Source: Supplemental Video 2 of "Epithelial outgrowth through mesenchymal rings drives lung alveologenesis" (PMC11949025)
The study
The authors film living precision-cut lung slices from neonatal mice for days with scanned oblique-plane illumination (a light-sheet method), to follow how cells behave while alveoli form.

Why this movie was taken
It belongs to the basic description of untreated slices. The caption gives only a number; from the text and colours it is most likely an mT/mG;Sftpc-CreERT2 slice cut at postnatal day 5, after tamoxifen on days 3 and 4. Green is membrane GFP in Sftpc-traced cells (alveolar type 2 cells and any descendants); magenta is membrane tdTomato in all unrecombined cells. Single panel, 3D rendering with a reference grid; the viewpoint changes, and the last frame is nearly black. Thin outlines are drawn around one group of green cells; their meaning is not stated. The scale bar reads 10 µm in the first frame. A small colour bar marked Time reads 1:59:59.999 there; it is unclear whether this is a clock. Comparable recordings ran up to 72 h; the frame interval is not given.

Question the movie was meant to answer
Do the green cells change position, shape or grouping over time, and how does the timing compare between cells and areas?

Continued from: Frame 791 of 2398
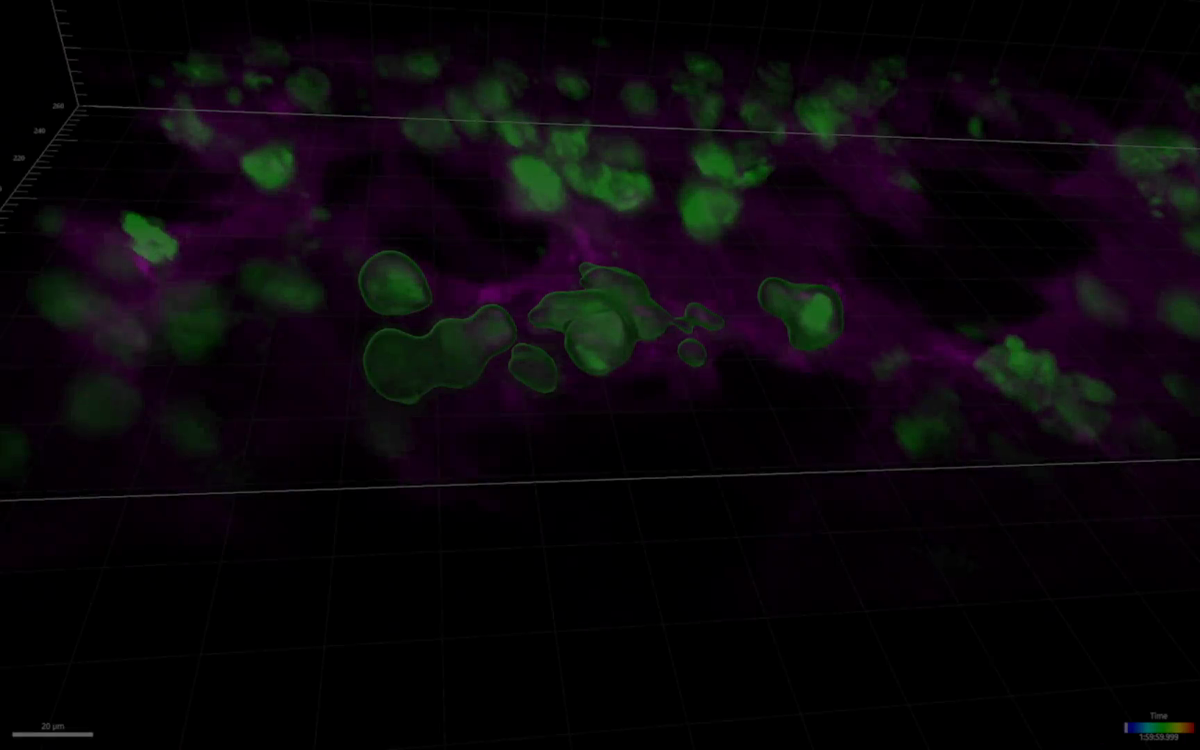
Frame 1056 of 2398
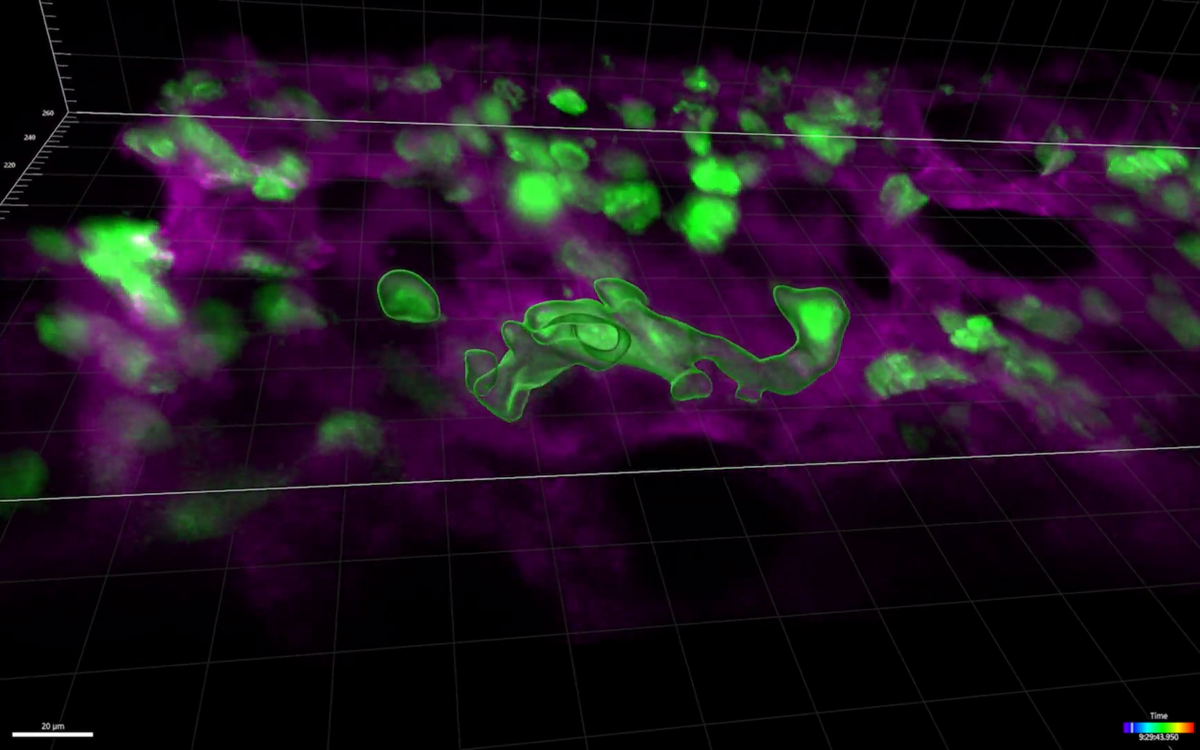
The traced epithelium spreads and links up within about 7.5 hours. While the viewpoint circles, the clock stays fixed and the cells keep their shapes; the face-on angle shows the outlined cells along walls near a rounded airspace. Once time runs, the central cells lengthen along the wall while the farther cell sends a process toward them, and the two meet at just under 7 h. GFP runs the whole length of this bridge where the wall was nearly GFP-free before, so traced membrane really fills the gap.

The bridge crosses where the small outlined pieces lay, strengthening the case that they belonged to extending processes. Growth from both sides is the simplest reading, although one surface cannot prove that the membranes touch, and wall deformation may have brought the cells closer.

The central body also lengthens at its other end by joining neighbours. The outer part of the lobed body fades to dim GFP by about 4.7 h, while its inner part and the adjoining oval enlarge and merge with the centre by about 7.5 h. The lone cell becomes somewhat smaller and more angular but stays separate, and a bright pair across the wall remains rounded. Spreading is therefore not synchronous. The nearby airspace looks narrower and traced cells elsewhere shift, so tissue movement contributes. No division is visible.

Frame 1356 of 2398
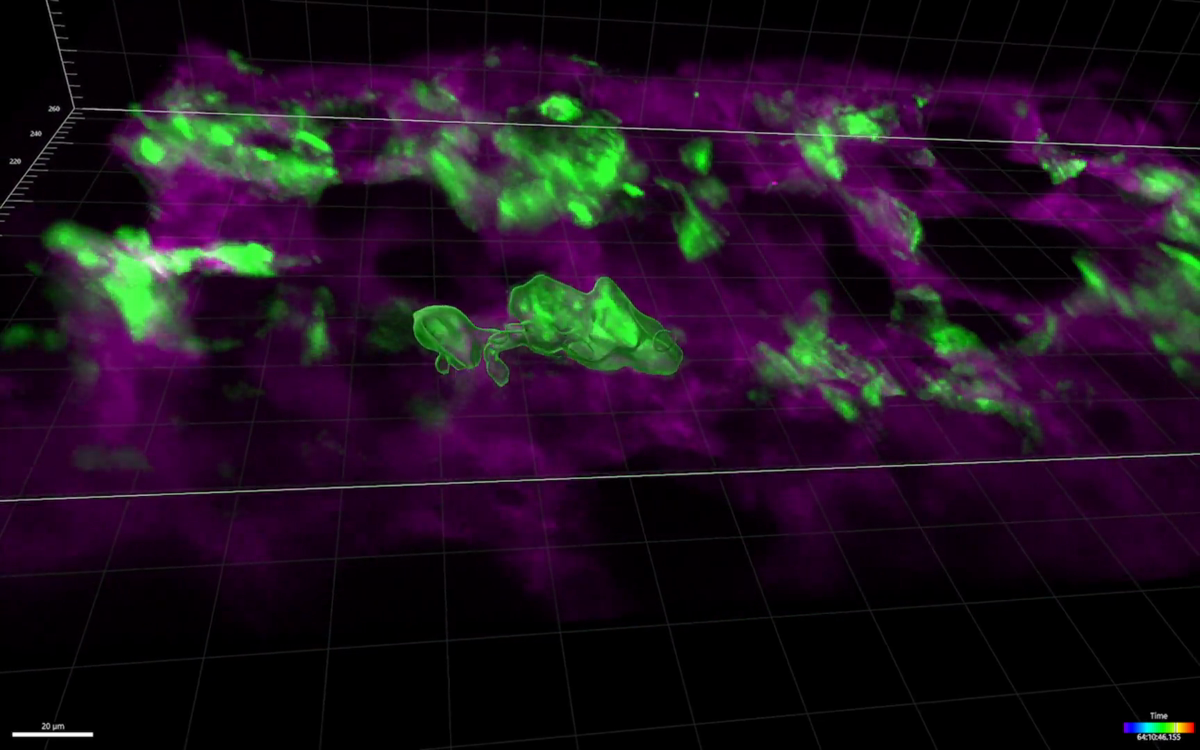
The traced epithelium reorganises repeatedly over about 55 hours, with links forming and breaking instead of one steady spread. The bridge between the central body and the farther cell thins into a branched strand by about 23–27 h, when the outline drops it, but weak GFP still spans the gap, so this is not a clean separation. It thickens again by 28 h and persists to about 45 h. It then fades, and by about 60 h hardly any GFP remains between the two. The farther cell ends among its streaked, GFP-positive neighbours.

The lone cell takes the opposite course. At about 37 h it extends inward to meet the central body while its outer end stays in place, then broadens. After about 54 h its outer end draws in, and by 64 h only a thin neck joins it to the centre, which has thickened into a lobed cluster. Cell retraction or wall folding could each explain this.

Timing differs elsewhere. Cells along the upper wall, which include the first clip's group, become streaked progressively between about 28 and 54 h. A bright clump starts sending an arm along a tdTomato-labelled strand at about 41–46 h. A smaller traced cell on that strand dims beforehand. The arm lengthens and gains a thick end, suggesting a cell crawling or spreading along the septum. Deep traced cells fade, through death, movement or lost signal. No division is evident.

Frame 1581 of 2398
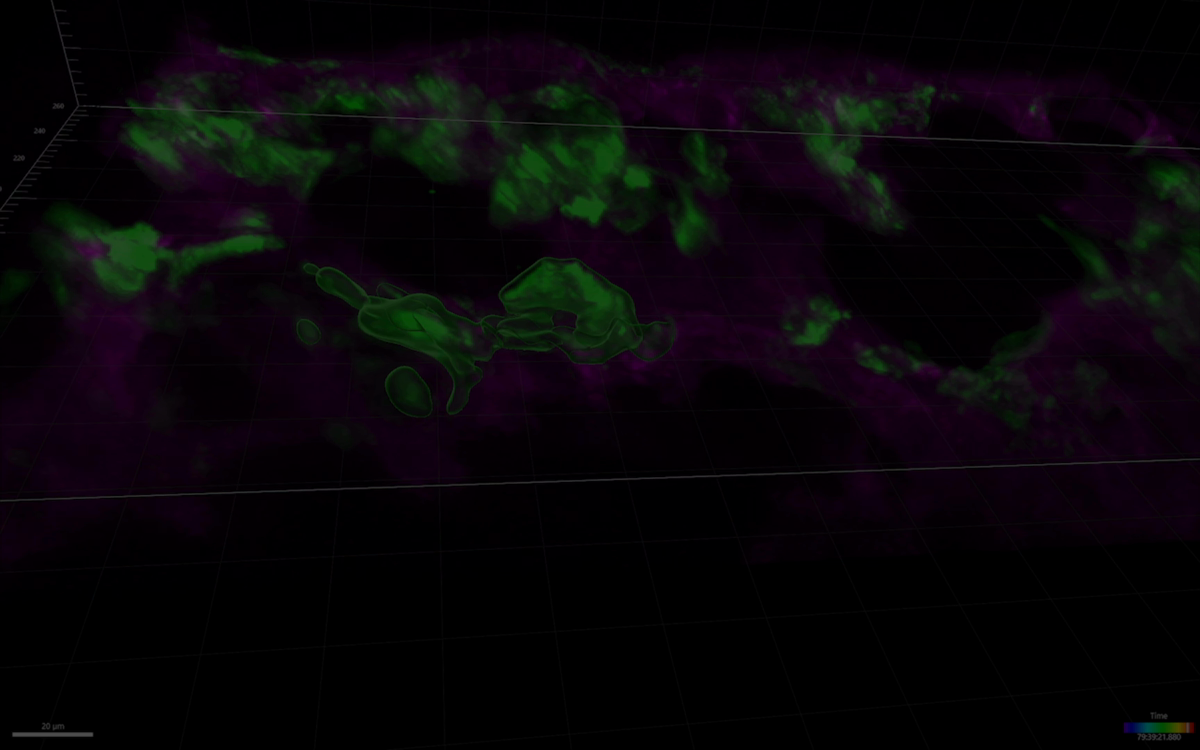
The traced epithelium changes shape again over about 15 hours, and the lone cell that had drawn toward the centre now spreads. It first lengthens into a bent body, then stretches outward along the wall while another limb points into it. The bulb-tipped piece at its outer end is not clearly its own outgrowth: it becomes outlined as a separate speck at about 73 h, enlarges, and is joined to the body only by about 77 h. Two traced pieces meeting is therefore at least as likely as a single protrusion. The body's thin link to the centre is lost, then restored by the end.

The central cluster first rounds into a dome, then opens into an arch around a GFP-poor gap, so its thickening was also temporary. A dim oval below the lone cell was already faintly visible and becomes outlined as it brightens; it does not visibly split off, so it probably moves up from depth.

Both nearby airspaces become wider and clearer as tdTomato-labelled tissue within them recedes, and traced cells line the rim of one. This fits wall remodelling or drift. The crawling-like arm persists with little net extension and thins where it meets its clump. The upper wall appears to change less, although from the first viewpoint the same group reshapes strongly over these hours, so angle hides some change. The clock stops at 79:39; the final dimming is a fade.

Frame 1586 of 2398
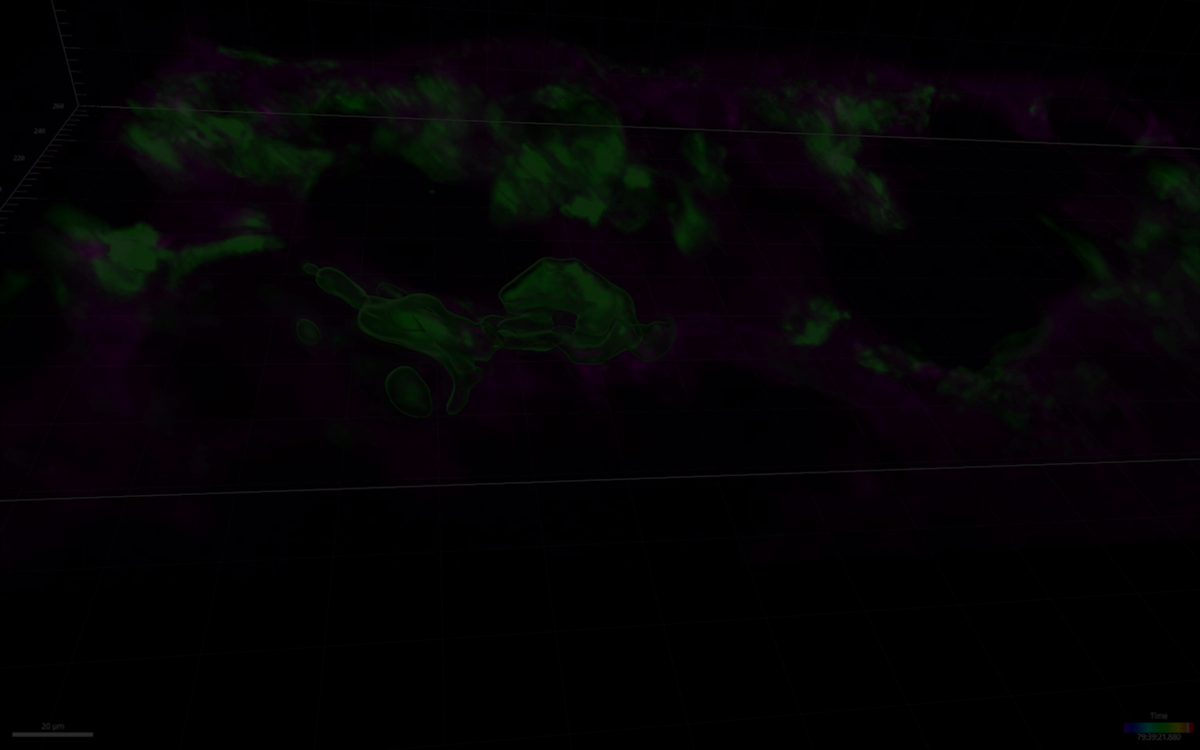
The traced epithelium does not change here. The clock stays at 79:39, every outlined cell keeps its shape and place, and GFP and tdTomato dim together as the clip fades, so this is neither reporter loss nor cell death.

The held view does show how mixed the end state is. The formerly lone cell is long and branched, the cluster beside it is arched, and the oval cell below remains smooth and unattached, so neighbours in one stretch of wall have not converged on a single form. The bulb-tipped piece narrows where it meets the long body and again before its tip. With its late, separate appearance, this favours a second cell or fragment abutting the body over a beaded protrusion, but does not exclude the latter. A still smaller oval piece nearby could be a process or fragment. None of these shapes establishes type 1 fate.

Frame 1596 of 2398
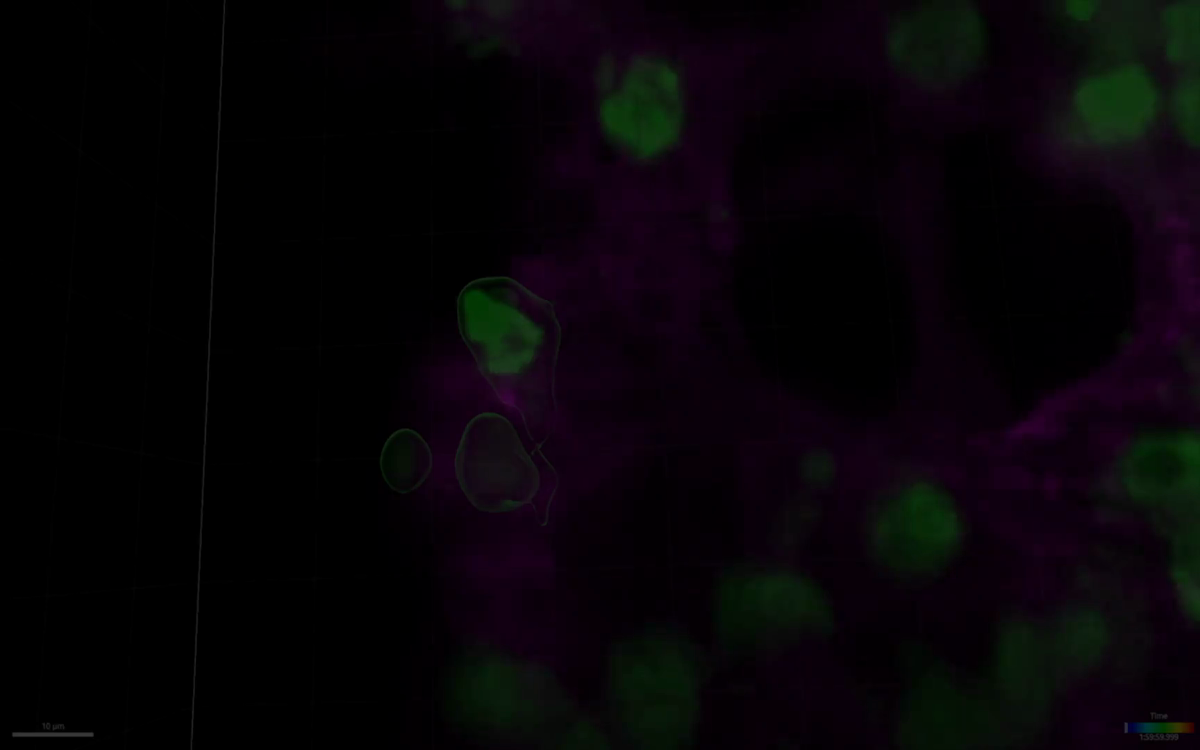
The traced epithelium is back at an early, mostly compact stage because a third clip has begun, again from the start of the same recording, now with a close view of one margin of the imaged block. The cells of the last clip have not rounded up: the view cuts through black, the scale bar reads 10 µm and the clock is again near 2 h. The rising GFP and tdTomato are a fade-in. The hollow traced profile and the lone round cell of the second clip recur here, away from the new outlined set.

Most traced cells are round, isolated and about 10 µm across, consistent with AT2 cells. Some have a GFP-poor centre, as a membrane label would leave around the nucleus or other unlabelled contents. A tdTomato-labelled strand separates two probable airspaces; it is the side wall seen beside the airspace in the first clip.

The outlined set lies beside a dark region that could be airspace or the slice edge. Its upper member has a bright, notched body and is the clump that sent out an arm in the second clip, seen here before that happened. Its larger outline tapers toward a dim oval cell, perhaps as a thin process. A smaller oval stands apart and could be a partly captured cell. Contact, movement and kinship cannot yet be judged.

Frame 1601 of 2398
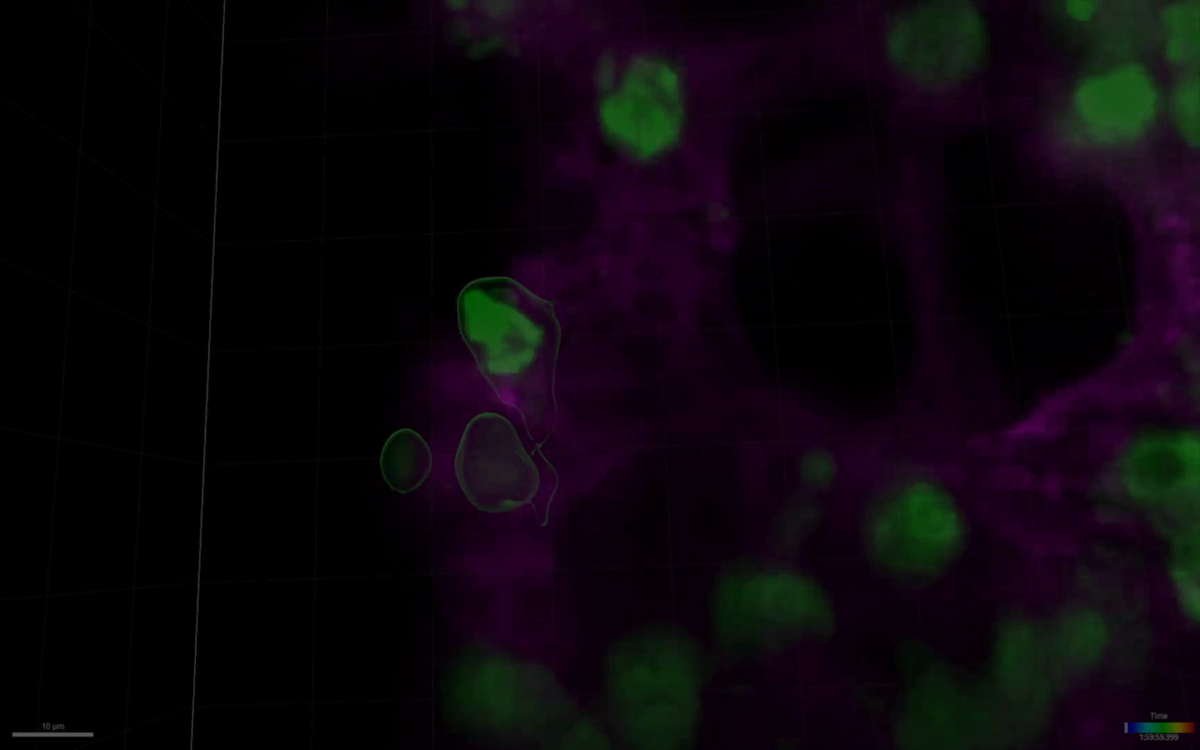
The traced epithelium has not changed: each outlined cell keeps its form and place, the clock still reads 1:59:59.999, and GFP and tdTomato brighten together as the clip fades in.

The clearer view does weaken my suggestion that the upper outlined cell tapers into a process. Strong GFP fills only its notched, compact body, while the tapering part of the outline holds mostly tdTomato signal with a bright spot at its edge. That part could be a thin, weakly labelled extension over unrecombined wall, or a surface drawn too generously. The outline narrows to a thread that crosses beside the oval cell and runs on past it, so contact between the two remains unproven.

The oval cell looks pale, with weak GFP mixed with tdTomato. It may lie deeper behind wall tissue, or have recombined recently and still carry tdTomato made before Cre acted, since tamoxifen was probably given only a day or two before slicing.

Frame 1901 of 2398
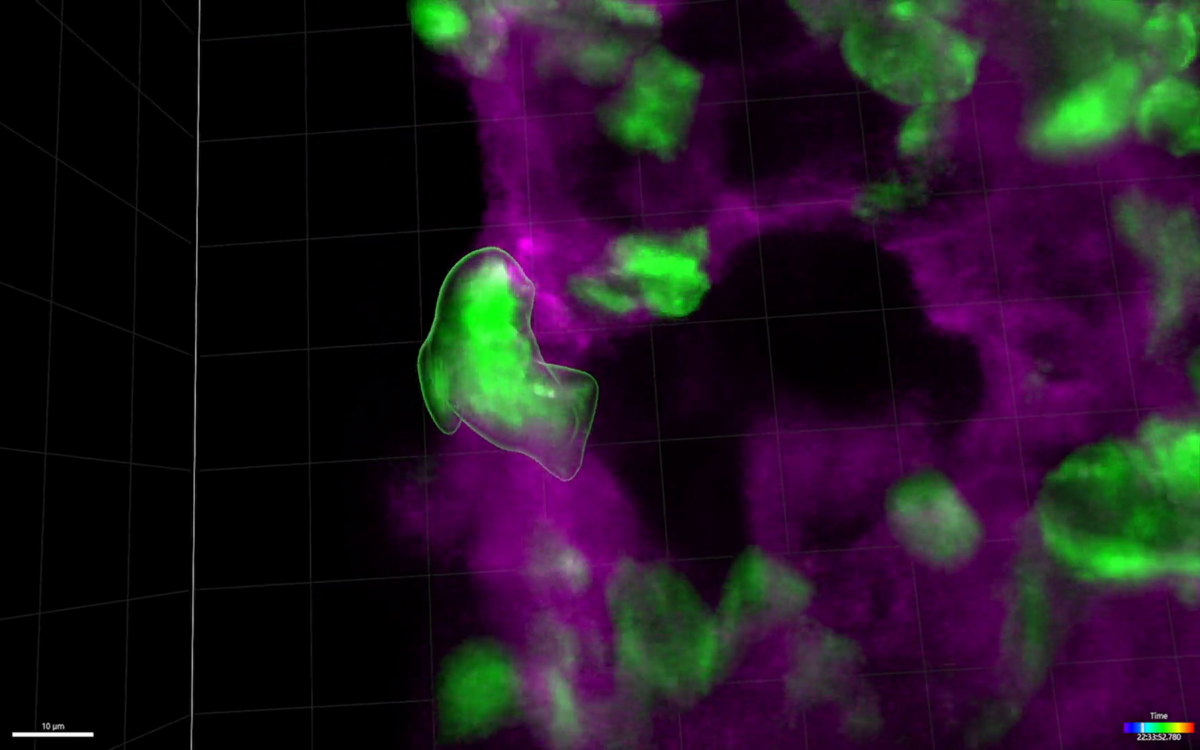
The traced epithelium changes from compact to spread within about 20 hours. While the viewpoint turns, the clock is fixed and nothing changes; once time runs, the upper outlined cell first enlarges and brightens, then lengthens into a curved body with a broad, dimmer foot on the wall. GFP now enters that tapered side, so the process I doubted gains support. A thread in the outline also runs down the wall to small, weakly GFP-positive pieces for several hours; it is gone by about 14 h, though the pieces remain. The pale oval loses most of its GFP in place by about 8 h, while tdTomato there stays strong, so it probably sank or was covered rather than joining this body. An oval outside the wall persists longer, then dims and vanishes by about 20 h, through death, loss from the tissue edge or movement in depth.

A jagged traced cell or pair appears at about 9 h beside the airspace rim without visibly splitting from a neighbour, probably emerging from depth. Between about 5 and 13 h the septum merges with the far wall, the airspace beyond it narrows and fills with tdTomato-labelled tissue, and a new strand crosses above the remaining opening. So many linked shifts suggest the wall is deforming or drifting as a whole. Across the tissue, the second clip's hollow profile expands into a large arc, while its lone cell, lower down, stays rounded: spreading is again asynchronous. No division is evident.

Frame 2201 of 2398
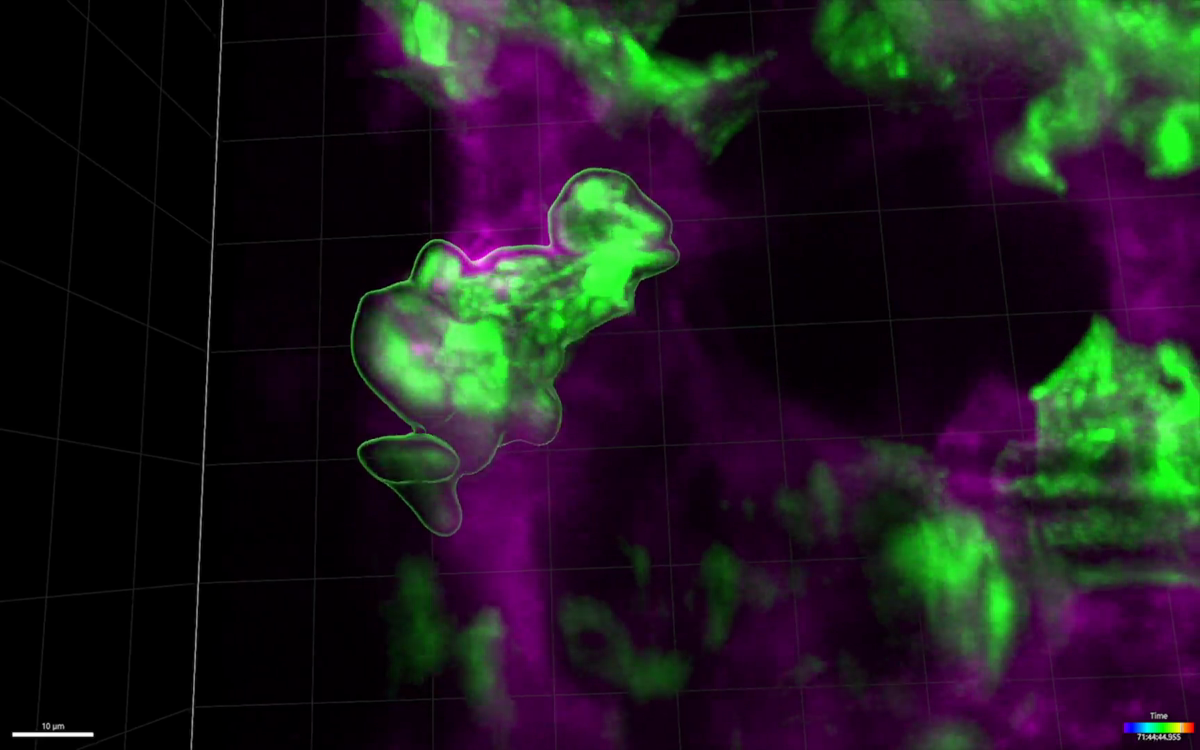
The traced epithelium grows more branched over about 49 hours, with its most directional extension coming late. The outlined body first buds an outer lobe and briefly connects again by a thread to small pieces down the wall, but that link is gone by about 37 h. It then broadens, develops a corner toward the airspace by about 45 h, points along the wall near 55 h and sends out an arm that ends in a thick lobe by 72 h, when the whole body spans roughly 40–50 µm. This is the arm seen from another angle in the second clip, with the same timing, so it is not a product of viewpoint. Such polarised growth suggests active spreading or crawling by one or more cells.

The arm follows the path of the jagged neighbour, which shrank and dimmed beforehand; that cell could have died, moved in depth or partly joined the body. An oval piece appears below at about 53 h without visibly dividing from it.

The tdTomato-labelled strand above the airspace also fades, so that two openings merge into one roughly 40 µm across; remodelling or drift may help the arm along. The lower rounded cell turns irregular by about 33 h and reaches the neighbouring arc by about 41 h, as the second clip's lone cell did at about 37 h. Several neighbours fragment and dim, possibly through death. Straight bands in the distant arc are probably scan or motion artefact, not cell structure.

